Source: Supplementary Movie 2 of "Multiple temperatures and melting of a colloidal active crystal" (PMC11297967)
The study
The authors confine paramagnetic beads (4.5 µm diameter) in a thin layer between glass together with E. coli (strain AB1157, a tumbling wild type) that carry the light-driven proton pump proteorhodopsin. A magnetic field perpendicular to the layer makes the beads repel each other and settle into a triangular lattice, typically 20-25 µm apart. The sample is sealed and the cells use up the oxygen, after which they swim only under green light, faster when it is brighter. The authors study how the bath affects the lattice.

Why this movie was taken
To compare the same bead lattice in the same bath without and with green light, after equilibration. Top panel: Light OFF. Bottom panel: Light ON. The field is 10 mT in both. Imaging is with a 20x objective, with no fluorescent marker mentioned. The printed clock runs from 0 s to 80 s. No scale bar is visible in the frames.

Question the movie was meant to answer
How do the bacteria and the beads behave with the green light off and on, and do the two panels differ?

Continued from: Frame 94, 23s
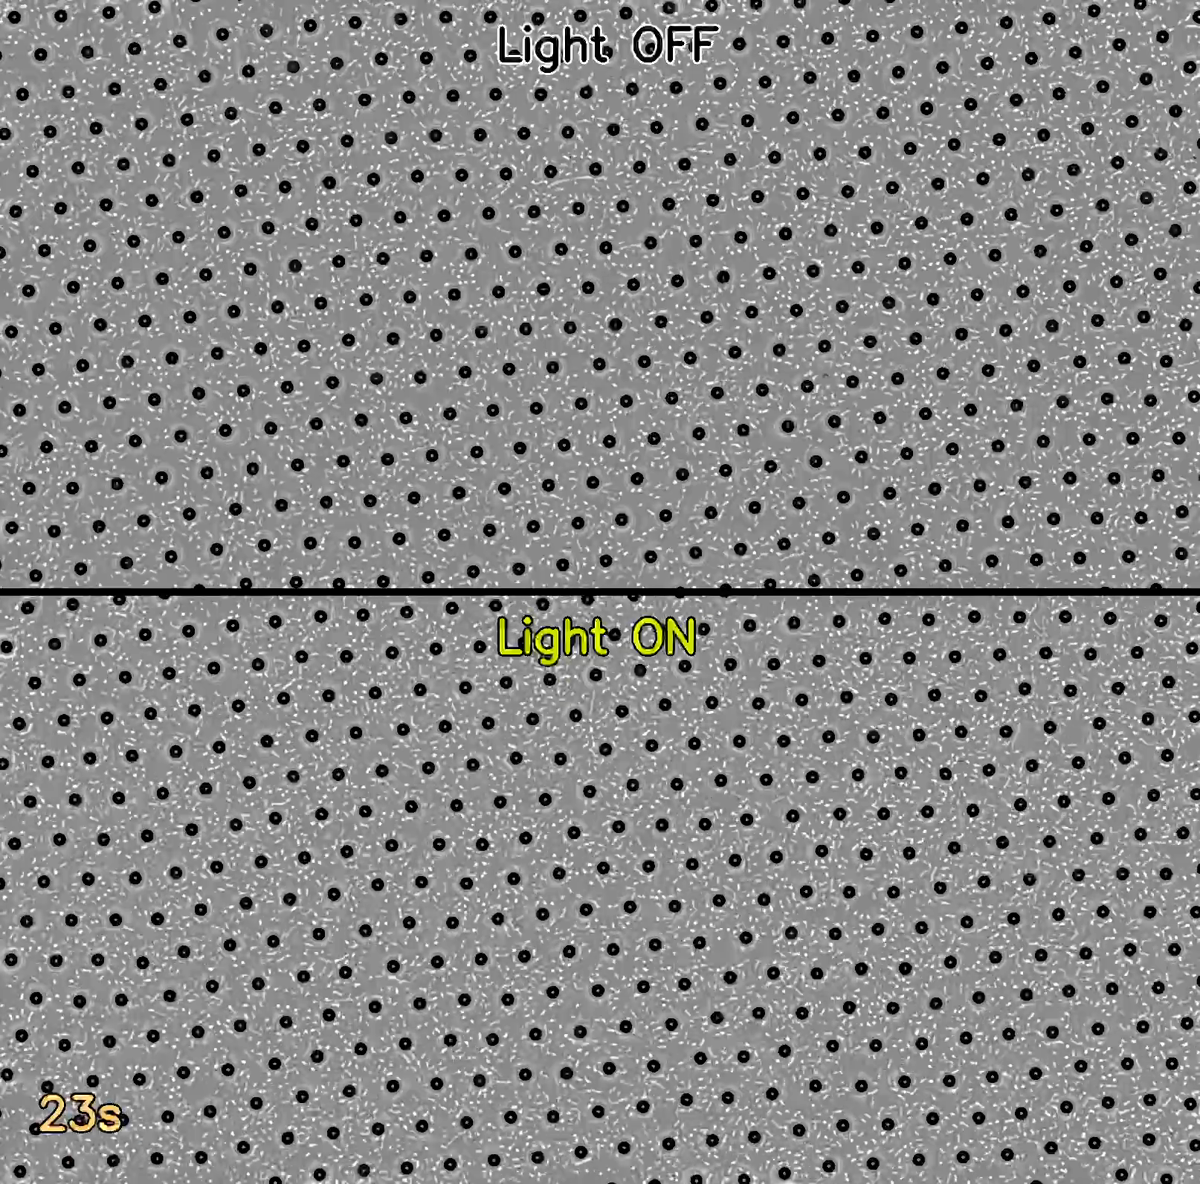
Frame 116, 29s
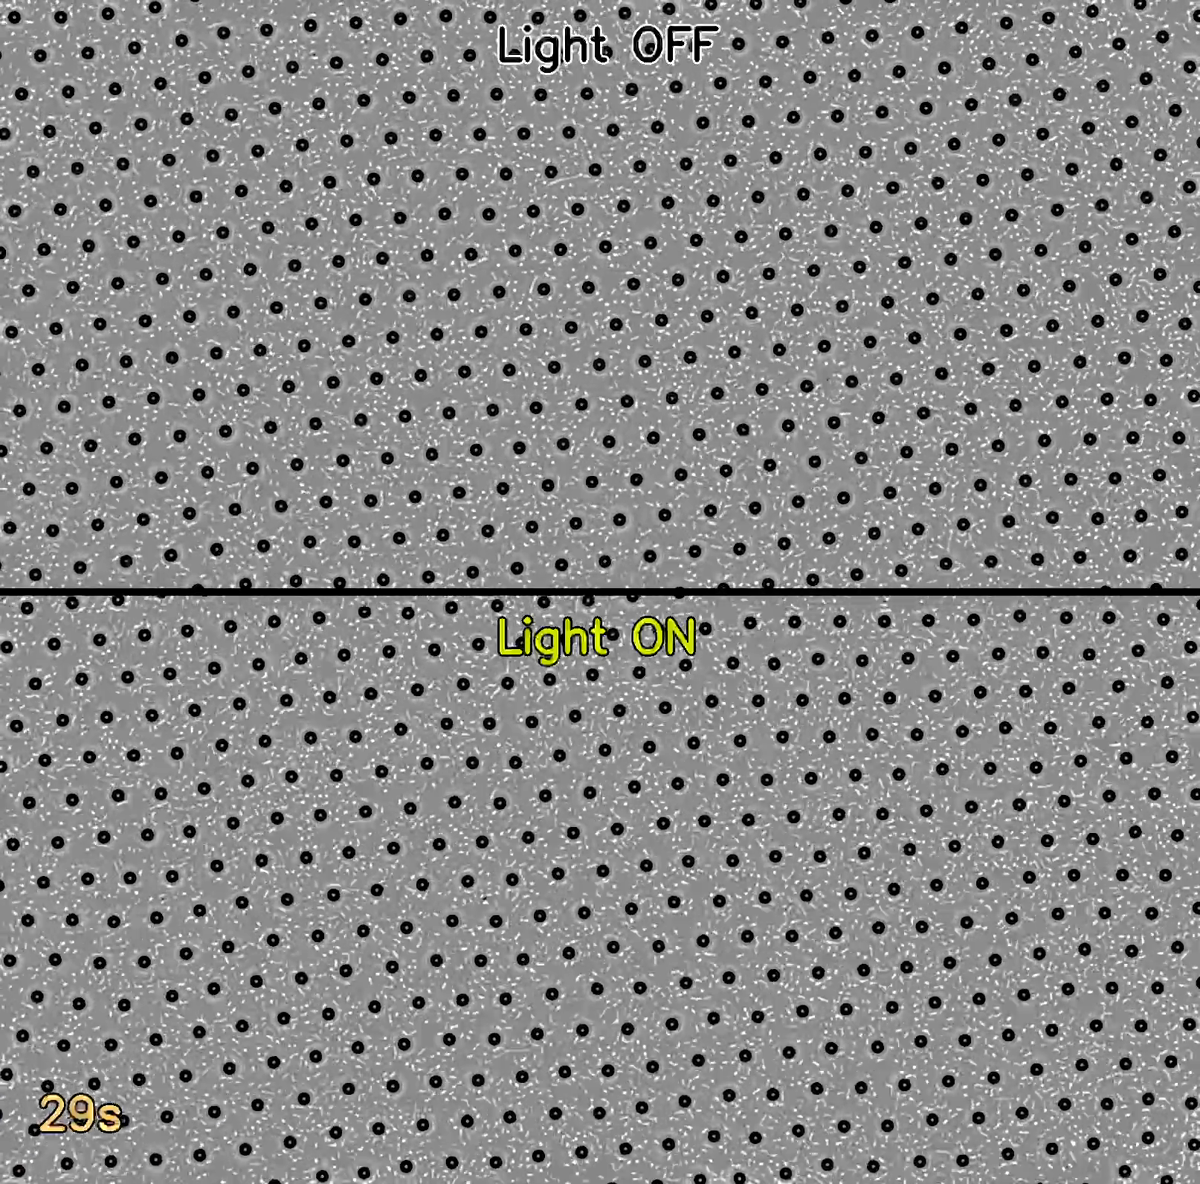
The lit bath is still in the same driven steady state, now seen for about 29 seconds. The typical lit bead ends about 1.1 µm from its 23 s position and a few about 3 µm away. Beads cover more than half of that distance within one second and then move back and forth, with no clear neighbour exchanges. One bent stretch of a row is straighter by 29 s while neighbouring stretches are newly uneven. Dipolar repulsion is therefore probably smoothing old distortions as fresh bacterial kicks create new ones. That turnover weakens the idea from 0 s that the wavy rows are mainly fixed defects.

Dark beads typically move about 0.4 µm. A thin, elongated object there, possibly a filamentous cell, remains between the same two beads. The ordinary unlit cells around it likewise mostly jitter in place, still recognisable a second later, which fits motors without a proton supply. The lit cells keep replacing their pattern within a quarter second, and remain dispersed, with no obvious bead coating or collective alignment.

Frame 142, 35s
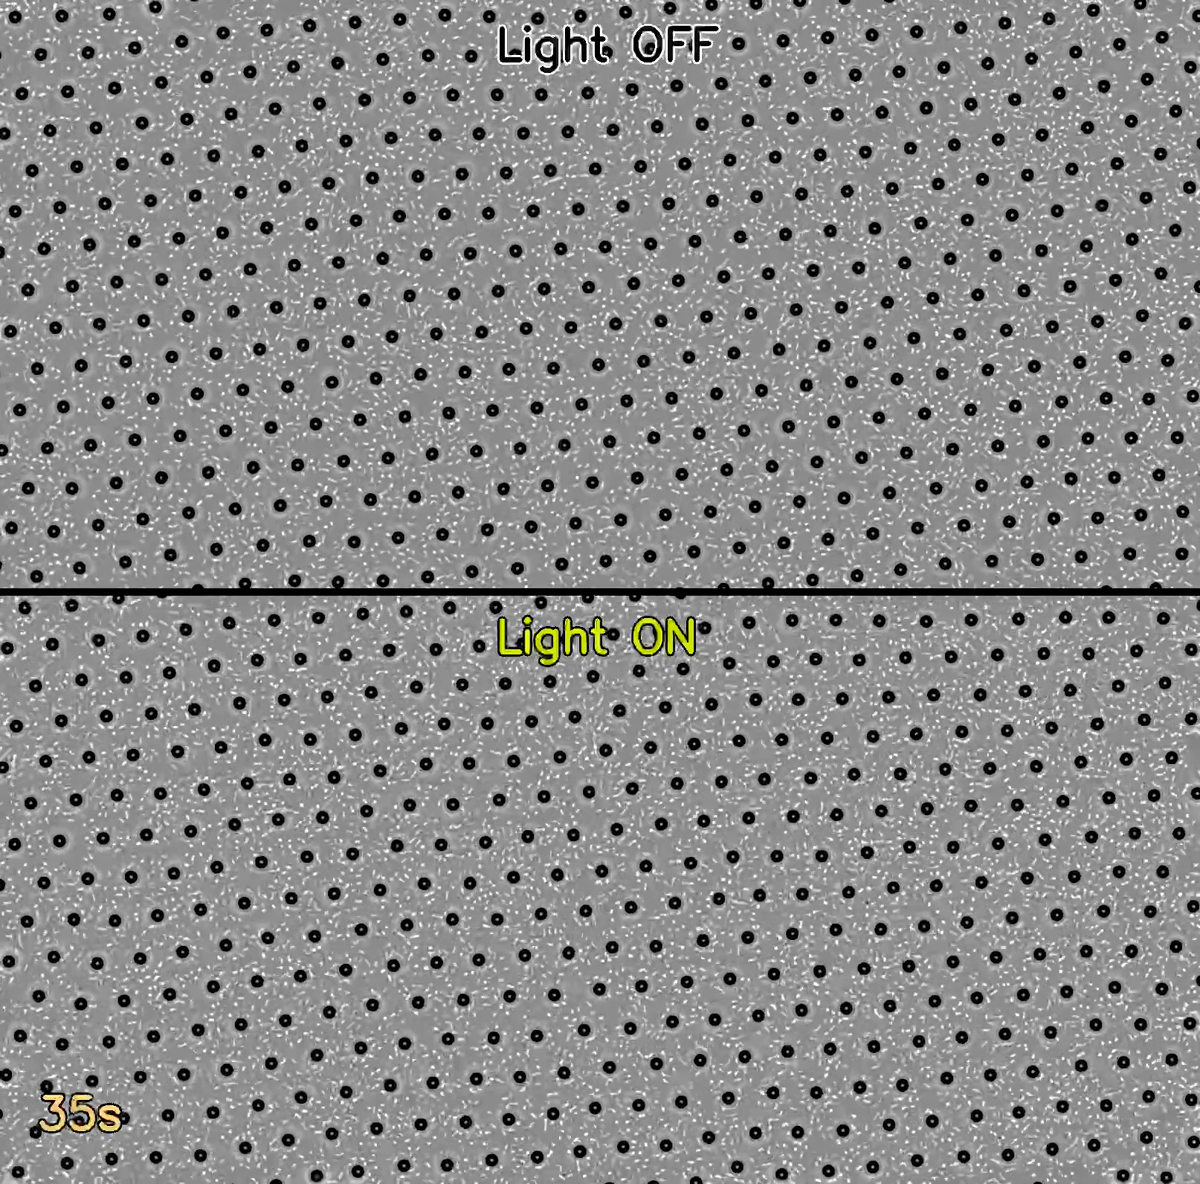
The lit bath keeps its steady state for another six seconds, with swimmers supplying energy as fast as drag dissipates it. The typical lit bead ends about 1 µm from its 29 s position and a few about 3 µm away, again with no clear neighbour exchanges. Along one outer row, two adjacent beads shift the same way by unequal amounts, squeezing one gap and widening the next, as expected if repulsion or shared flow passes on only part of a push.

Dark beads typically move about 0.4 µm. Since the cages should be similarly stiff at the same field and similar spacing, squaring these displacements suggests light raises the bead agitation about sixfold. That still does not show that the bath acts like a true temperature. Lit cells stay dispersed, so I see no sign that the forcing comes from swarms or bead-bound cells.

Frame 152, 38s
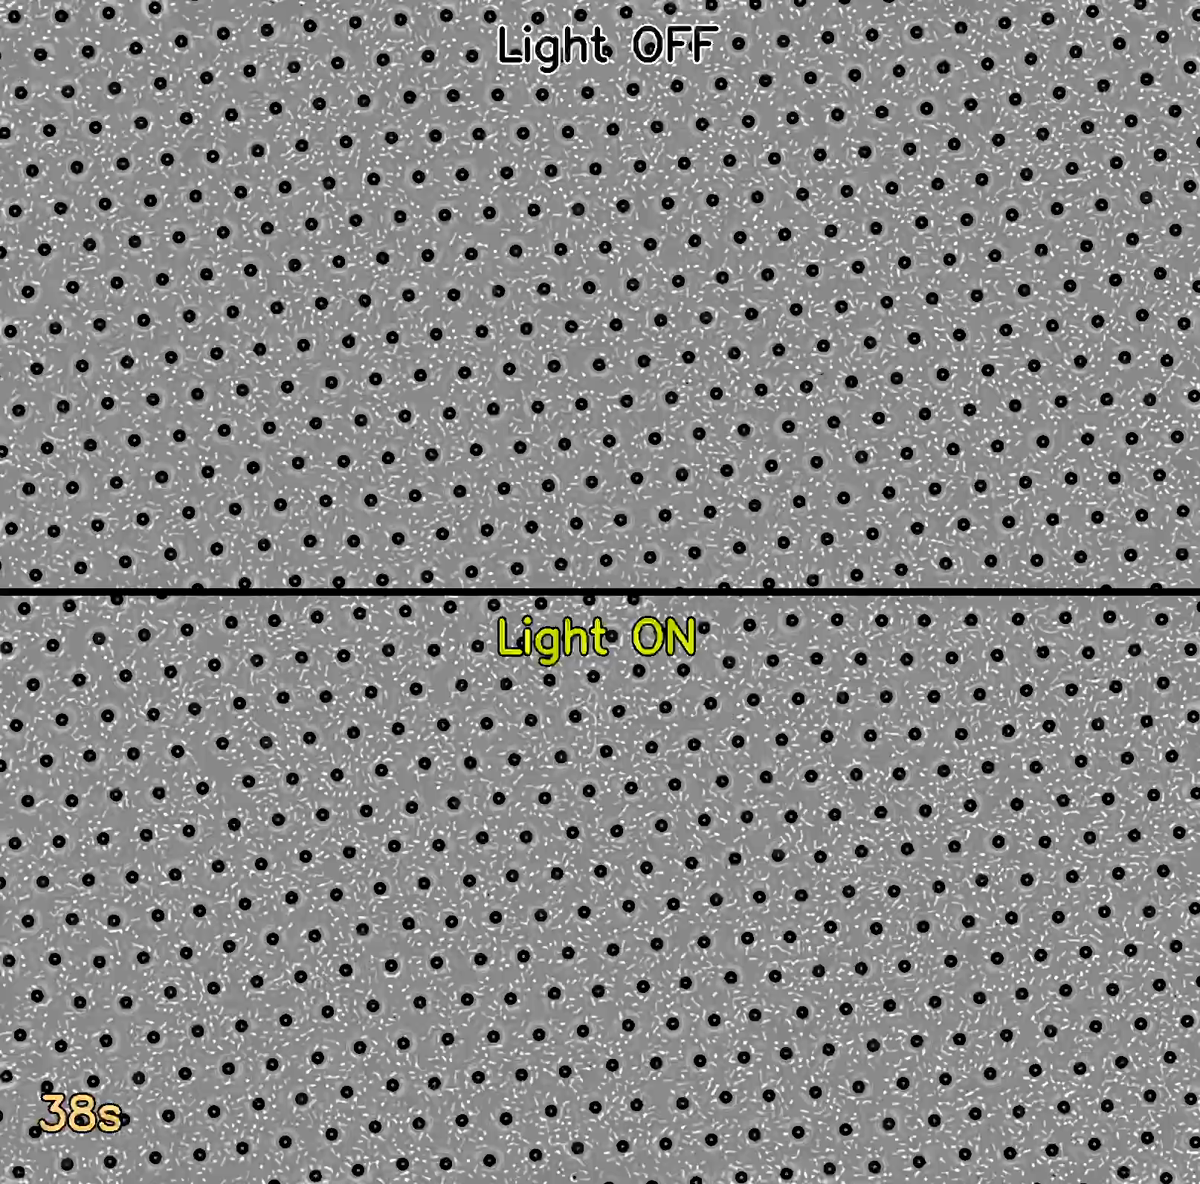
The lit bath stays in its driven steady state. The typical lit bead ends about 0.8 µm from its 35 s position and a few about 3 µm away, only a little less than over waits of six to nine seconds. This again fits caging over a few seconds, and I find no clear neighbour exchanges. Near the middle of the lattice, two adjacent beads in neighbouring rows close an unusually wide gap by about an eighth, mainly because one of them moves about 3 µm toward the other. Repulsion from the beads behind would close such a gap, but bacterial pushes could do the same.

Dark beads typically move about 0.3 µm. The ratio of squared displacements is again about sixfold, as at 35 s. Cells in both panels remain dispersed. They stand out more sharply now, which probably reflects compression, so I read no change in activity from it.

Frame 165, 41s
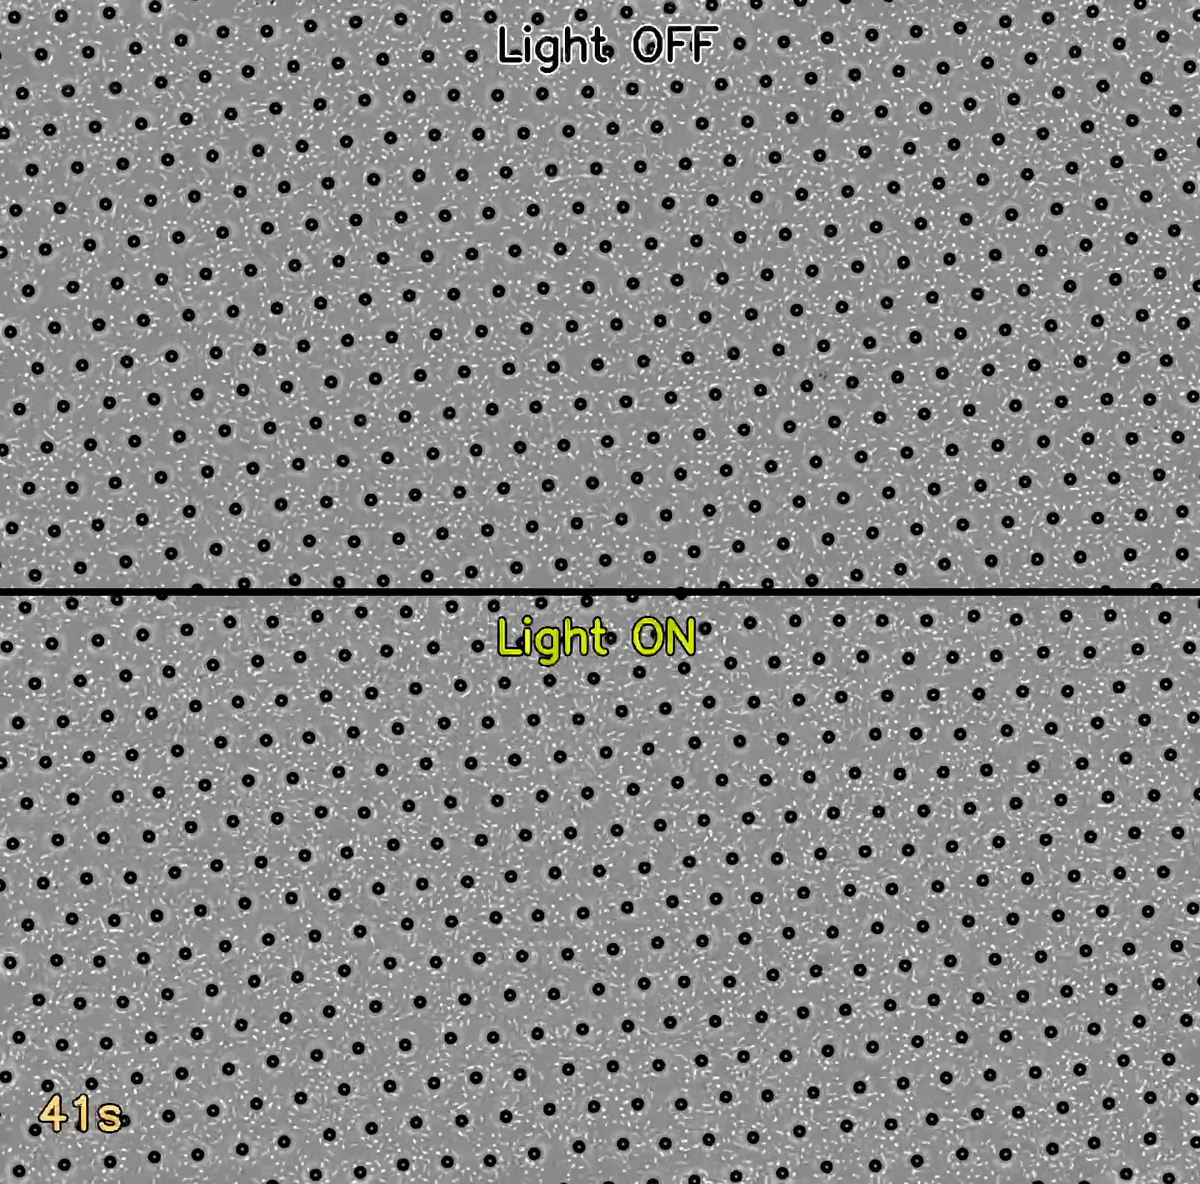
The lit bath remains in the same driven steady state, halfway through the movie. The typical lit bead ends just under 1 µm from its 38 s position and a few near 3 µm, close to the previous interval of similar length, with no clear neighbour exchanges. Dark beads typically move under 0.4 µm.

The new detail is a slight shear. Along an outer row of the lit lattice, many beads shift the same way along the row by about 0.7 µm on average, while the next row inward barely moves on average. Deeper in the lattice, eleven successive beads of one row slide about 1 µm the opposite way. These shifts are only a few percent of the lattice spacing, so the rows strain but do not slip past each other. Bacteria pushing on several beads, with repulsion or shared flow linking them, could produce this; the single interval cannot separate those routes. Lit cells remain dispersed with no obvious common alignment, so the shared bead motion need not imply collective swimming.

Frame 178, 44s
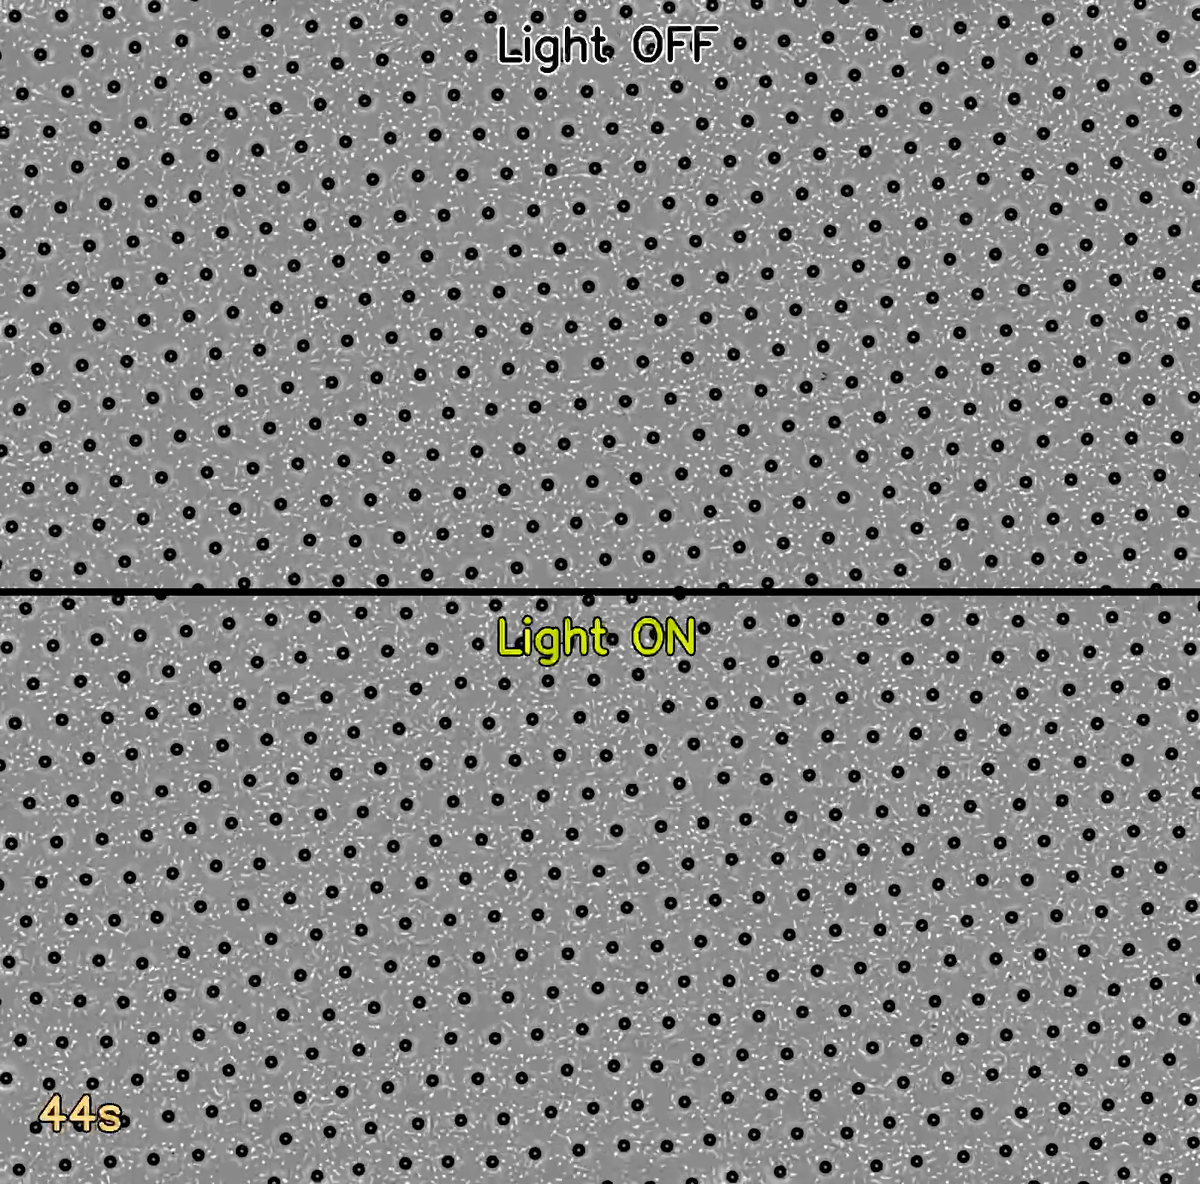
The lit bath keeps the same driven steady state, and the shear seen at 41 s does not build into slip. The outer row moves slightly back the other way, and the rows keep their registry and neighbours. That favours elastic strain held by dipolar repulsion over the start of plastic flow. The typical lit bead ends about 0.9 µm from its 41 s position, with a few near 2-3 µm. This is slightly less than in some longer intervals, but it fits the shorter wait and the scatter expected from irregular kicks, and does not show that the cells are weakening.

Dark beads again typically move about 0.4 µm, so the difference between the baths persists. The cells remain dispersed in both and still differ in motion: dark cells mostly hold their places over a second, while lit cells rearrange almost fully. Although single swimming paths are not resolved, this is direct evidence that the lit cells are propelled, presumably by proteorhodopsin.

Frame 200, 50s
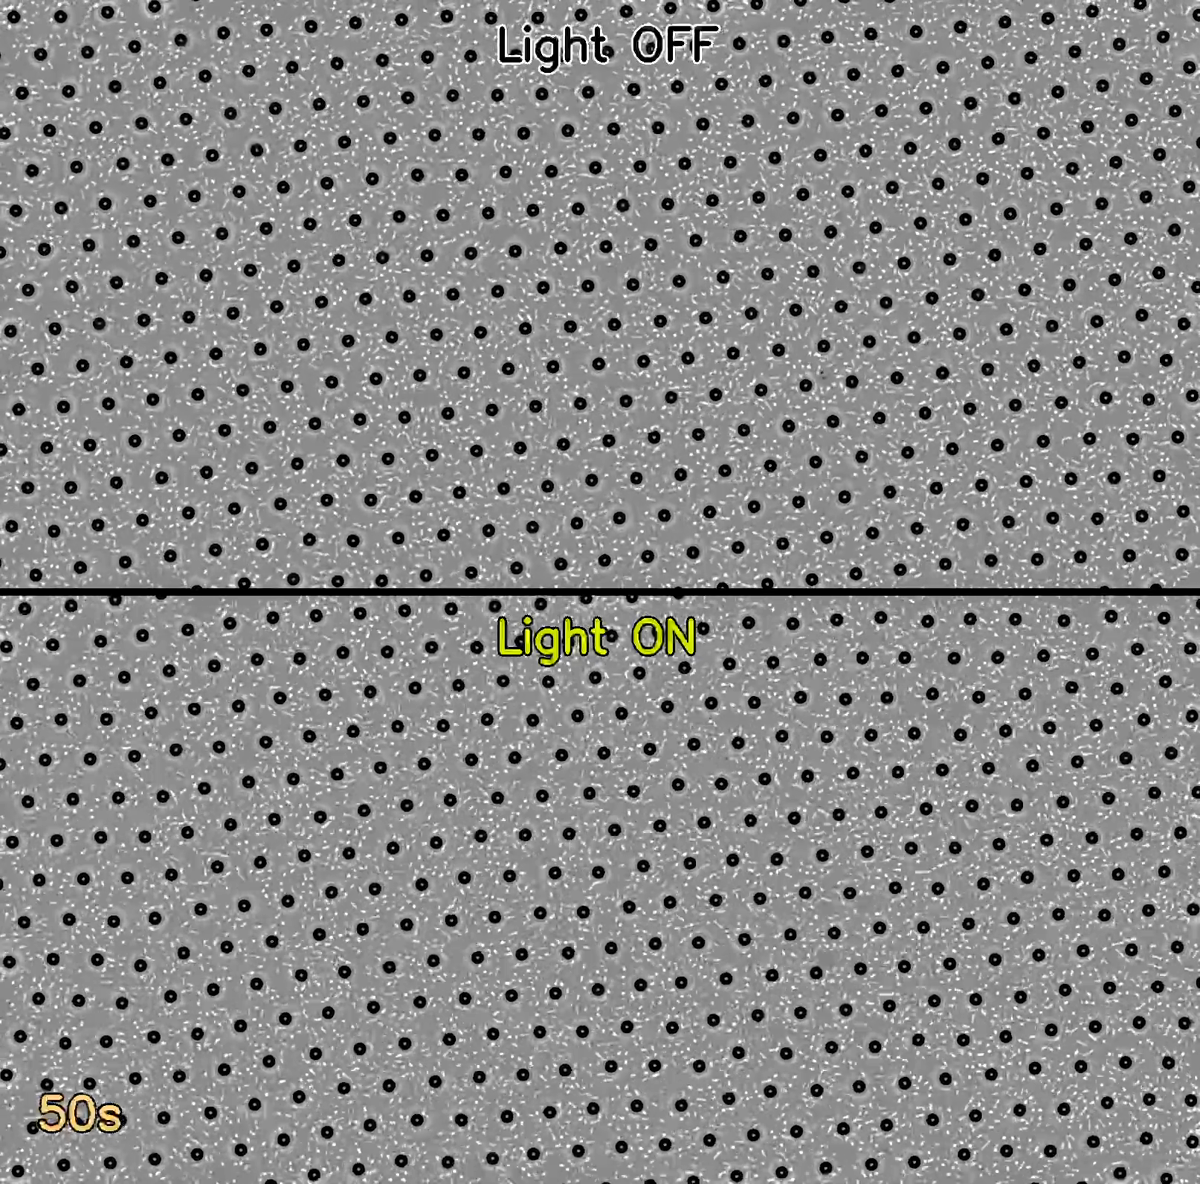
The lit bath stays in the same driven steady state. Six seconds on, the typical lit bead lies about 1 µm from its 44 s position, with a few near 3 µm, and I find no clear neighbour exchanges. Dark beads again typically move about 0.4 µm. A wait nearly twice the last one raised the lit displacements by only about a tenth, which fits caging and suggests the smaller shifts at 44 s were not the start of a decline in activity.

Along one outer row, about six successive lit beads end about 1 µm the same way along the row, while the row inward moves less evenly. This resembles the 41 s shear, and the rows again keep their registry. In other E. coli, runs typically last about a second, so a kick from one swimmer should be over well within this interval. The shared shift probably reflects many kicks filtered through bead repulsion or flow. Cells in both baths remain dispersed.

